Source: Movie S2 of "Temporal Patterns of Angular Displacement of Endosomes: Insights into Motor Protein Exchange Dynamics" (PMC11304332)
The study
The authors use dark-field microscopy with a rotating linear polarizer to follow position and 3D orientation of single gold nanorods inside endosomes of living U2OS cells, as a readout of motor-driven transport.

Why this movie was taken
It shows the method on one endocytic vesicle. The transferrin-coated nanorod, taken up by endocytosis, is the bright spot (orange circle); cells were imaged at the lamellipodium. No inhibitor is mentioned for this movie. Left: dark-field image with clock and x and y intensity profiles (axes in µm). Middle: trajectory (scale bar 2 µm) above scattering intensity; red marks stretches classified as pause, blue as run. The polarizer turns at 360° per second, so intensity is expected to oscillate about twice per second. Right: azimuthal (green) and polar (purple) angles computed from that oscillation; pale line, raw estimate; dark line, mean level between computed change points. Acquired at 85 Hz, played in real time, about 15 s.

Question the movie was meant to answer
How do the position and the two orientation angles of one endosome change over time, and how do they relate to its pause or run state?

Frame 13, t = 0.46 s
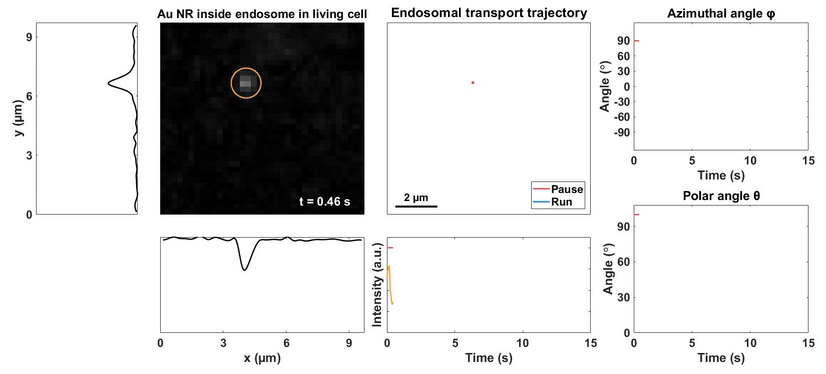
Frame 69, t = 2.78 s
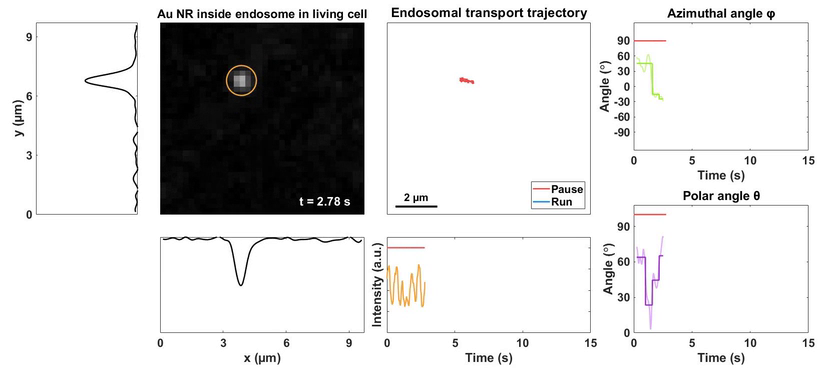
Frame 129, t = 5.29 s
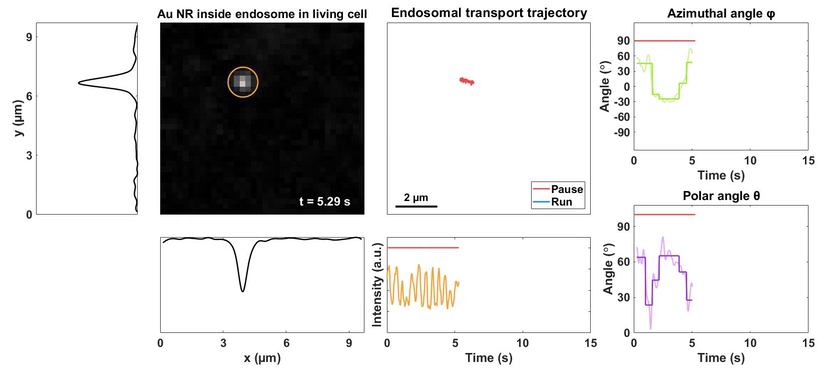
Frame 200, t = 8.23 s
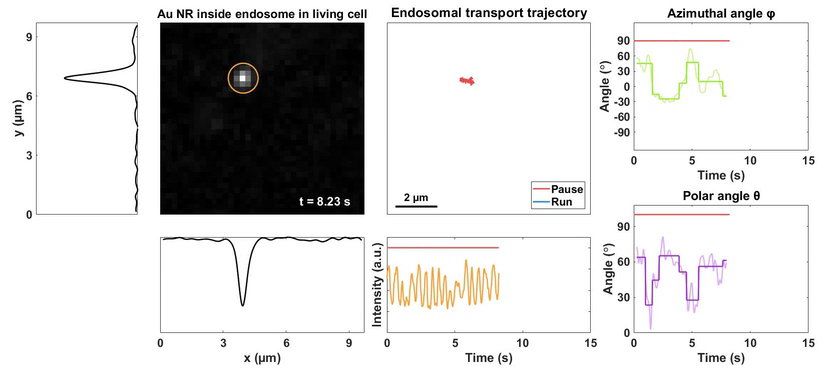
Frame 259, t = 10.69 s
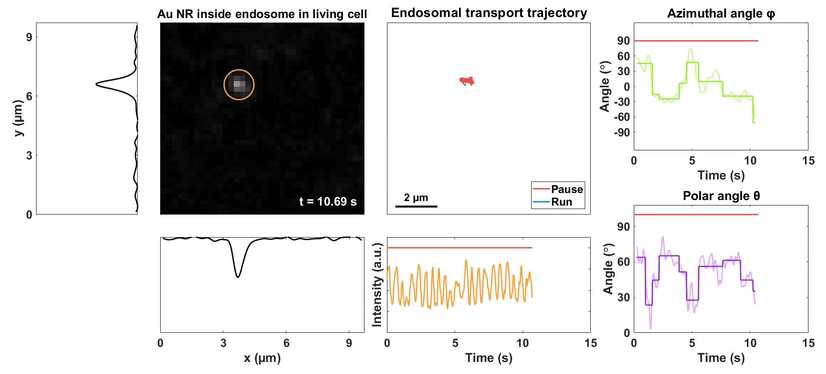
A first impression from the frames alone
Paused endosome goes out and back along nearly the same path in orientation space. Seen: the mean levels go from about -25° azimuth/65° polar, through about 5°/50°, to about 47°/28°, then return through about 10°/56° to about -20°/61°. The two intermediate poses differ by only about 7° in 3D and the start and end poses by about 6°, although the whole excursion is about 60°. Free rotational diffusion, or a rod rebinding at random inside the lumen, would not be expected to revisit the same intermediate. Inference: the endosome rocks about one soft rotational coordinate, such as a hinge made by a motor cluster or tether, with a few metastable poses, so a pause would be elastic and partly ordered. Caution: one cycle only, levels read from plots, and azimuth is weak near upright.

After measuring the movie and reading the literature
Paused endosome's repeated halfway pose is unconfirmed
In one movie, one paused endosome really swings about 60 degrees and comes back, but its halfway pose on the return is an average over a trace that was still swinging, and the closeness of the two paths cannot separate a hinge from ordinary wandering.

Not settled here: whether a hinge or random wandering turned this endosome. That needs raw directions from many pauses, immobilised rods through the authors' code, and motor inhibition. The material is one excursion of one endosome.

A gold nanorod in a paused endosome appears to go out through a halfway pose and come back through almost the same one. The plotted numbers are as the reader wrote: ends 6 deg apart, intermediates 6 deg apart, excursion 60 deg. The rotation is real, because intensity measured in the image pixels gives the same azimuth and tilt traces.

The halfway stop on the return is not confirmed. During 5.7-7.6 s the azimuth goes to about -14, close to the start, up to about +33 and down again. Only 17% of this segment lies within 10 deg of its mean, in both the plotted line and my demodulation, the lowest of nine segments in each. Going out, the azimuth ramps through the level in a segment close to the step finder's minimum length. Over 18 segmentations, a return level within 6.5 deg of the outgoing one appears in 3 and within 9 deg in 7; the plotted pattern of one step out and one step back appears in none at 6.5 deg. My earlier statement that the match simply vanishes at finer segmentation was wrong: a nearby level survives in some fits, usually followed by a second outward swing.

The raw paths lie 4.2-6.5 deg apart, depending on how the trace is read. In simulated free or confined diffusion, 6-9% of similar loops are as close as 4.2 deg and 21-26% as close as 5.5; in one-coordinate rocking 26% and 53%. Matching levels as tight as plotted occur in 0-6 of 400 diffusion or random-jump traces and 28 of 400 rocking traces. Both results lean toward rocking. I give them limited weight because the pattern was picked after looking. An earlier return between similar ends used a level 18-23 deg away, which does not suit fixed stops.

The other movie is synthetic. Figure S8, the other real pause plotted, shows no five-pose retrace by eye. Figures 1-4 and S1, S4, S6 were also viewed; Figure 2 plots what looks like this trace, and I found no statement on retracing. Reversible rocking is known for bacteria on membranes.

Conclusion: real swing; repeated halfway stop best explained by averaging (about 0.75, inference); a soft rotational coordinate remains possible (about 0.15).

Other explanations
(a) Rocking about one soft coordinate, with or without fixed stops. FOR: simulation ratios above; end poses recur, since the turning pose is 4 deg from the level at 1.0-1.5 s. AGAINST: no dwell on the return; the earlier return uses (-15,44), 18 and 23 deg from the later intermediates; even simulated rocking gives the level match in only 28 of 400. About 0.15, most of it without fixed stops.
(b) Three fixed poses visited in random order. FOR: 27 of 400 simulated traces. AGAINST: the return level is not a plateau. About 0.04.
(c) Two-pose switching with window-made intermediates. FOR: recurring ends; 8 of 400. AGAINST: a pure A-C-A jump did not give these levels. About 0.03.
(d) The turning pose is distorted by rotation within a polarizer cycle. FOR: fitted baseline rises at 5.1-5.6 s, 20,010 against 17,270. AGAINST: variable tilt fits better than variable baseline (BIC 148 against 168), though its spline took unphysical values. Unresolved; can coexist with any of these.
(e) Mirror poses: intensity gives azimuth modulo 180 deg and folded tilt, so equal-looking poses may differ. Inference from the method, untested.

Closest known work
Nearest opened: PMC11304332 (source), same trace, tremor and wobble sizes and their memory; left over is only the direction of return, in one excursion. PMC6354740 (opened, passages): reversible rocking of E. coli on a lipid membrane from transient binding; different object, outside cells. PMC5638882 (opened, passages): transferrin-coated nanorod cargo in A549 cells, turns at pauses attributed to track switching and motor rearrangement; no retrace in the passages read. It cites Gu 2012 on rotation of cargos at pauses in axons, not found in my searches and not opened, so prior report there is possible. PMC9512794 (opened, passages): phagosome rotation. PMC12937800 (not opened): pauses as motor-driven states. Nothing is established here as new.

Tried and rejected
Corrected on checking: my first report said the match is present with 6-7 segments and gone from 8 up. That was wrong. With 6 segments there is no outgoing intermediate; with 7 the levels are 8.6 deg apart; with 8-11 a level at 6.4-7.1 deg exists but is followed by a second outward level; from 12 up the nearest is 12.6 deg or more (demodulated trace). Isotropic random-walk null without the pipeline: 0.08-0.4% per five poses, 0.46% per ten, too strict for continuous motion. Shuffling the ten observed poses: 5.8%, uses poses known to match. Constant-tilt swing rejected by fit (BIC 196 against 148). One simulation script stopped on an error and was redone.

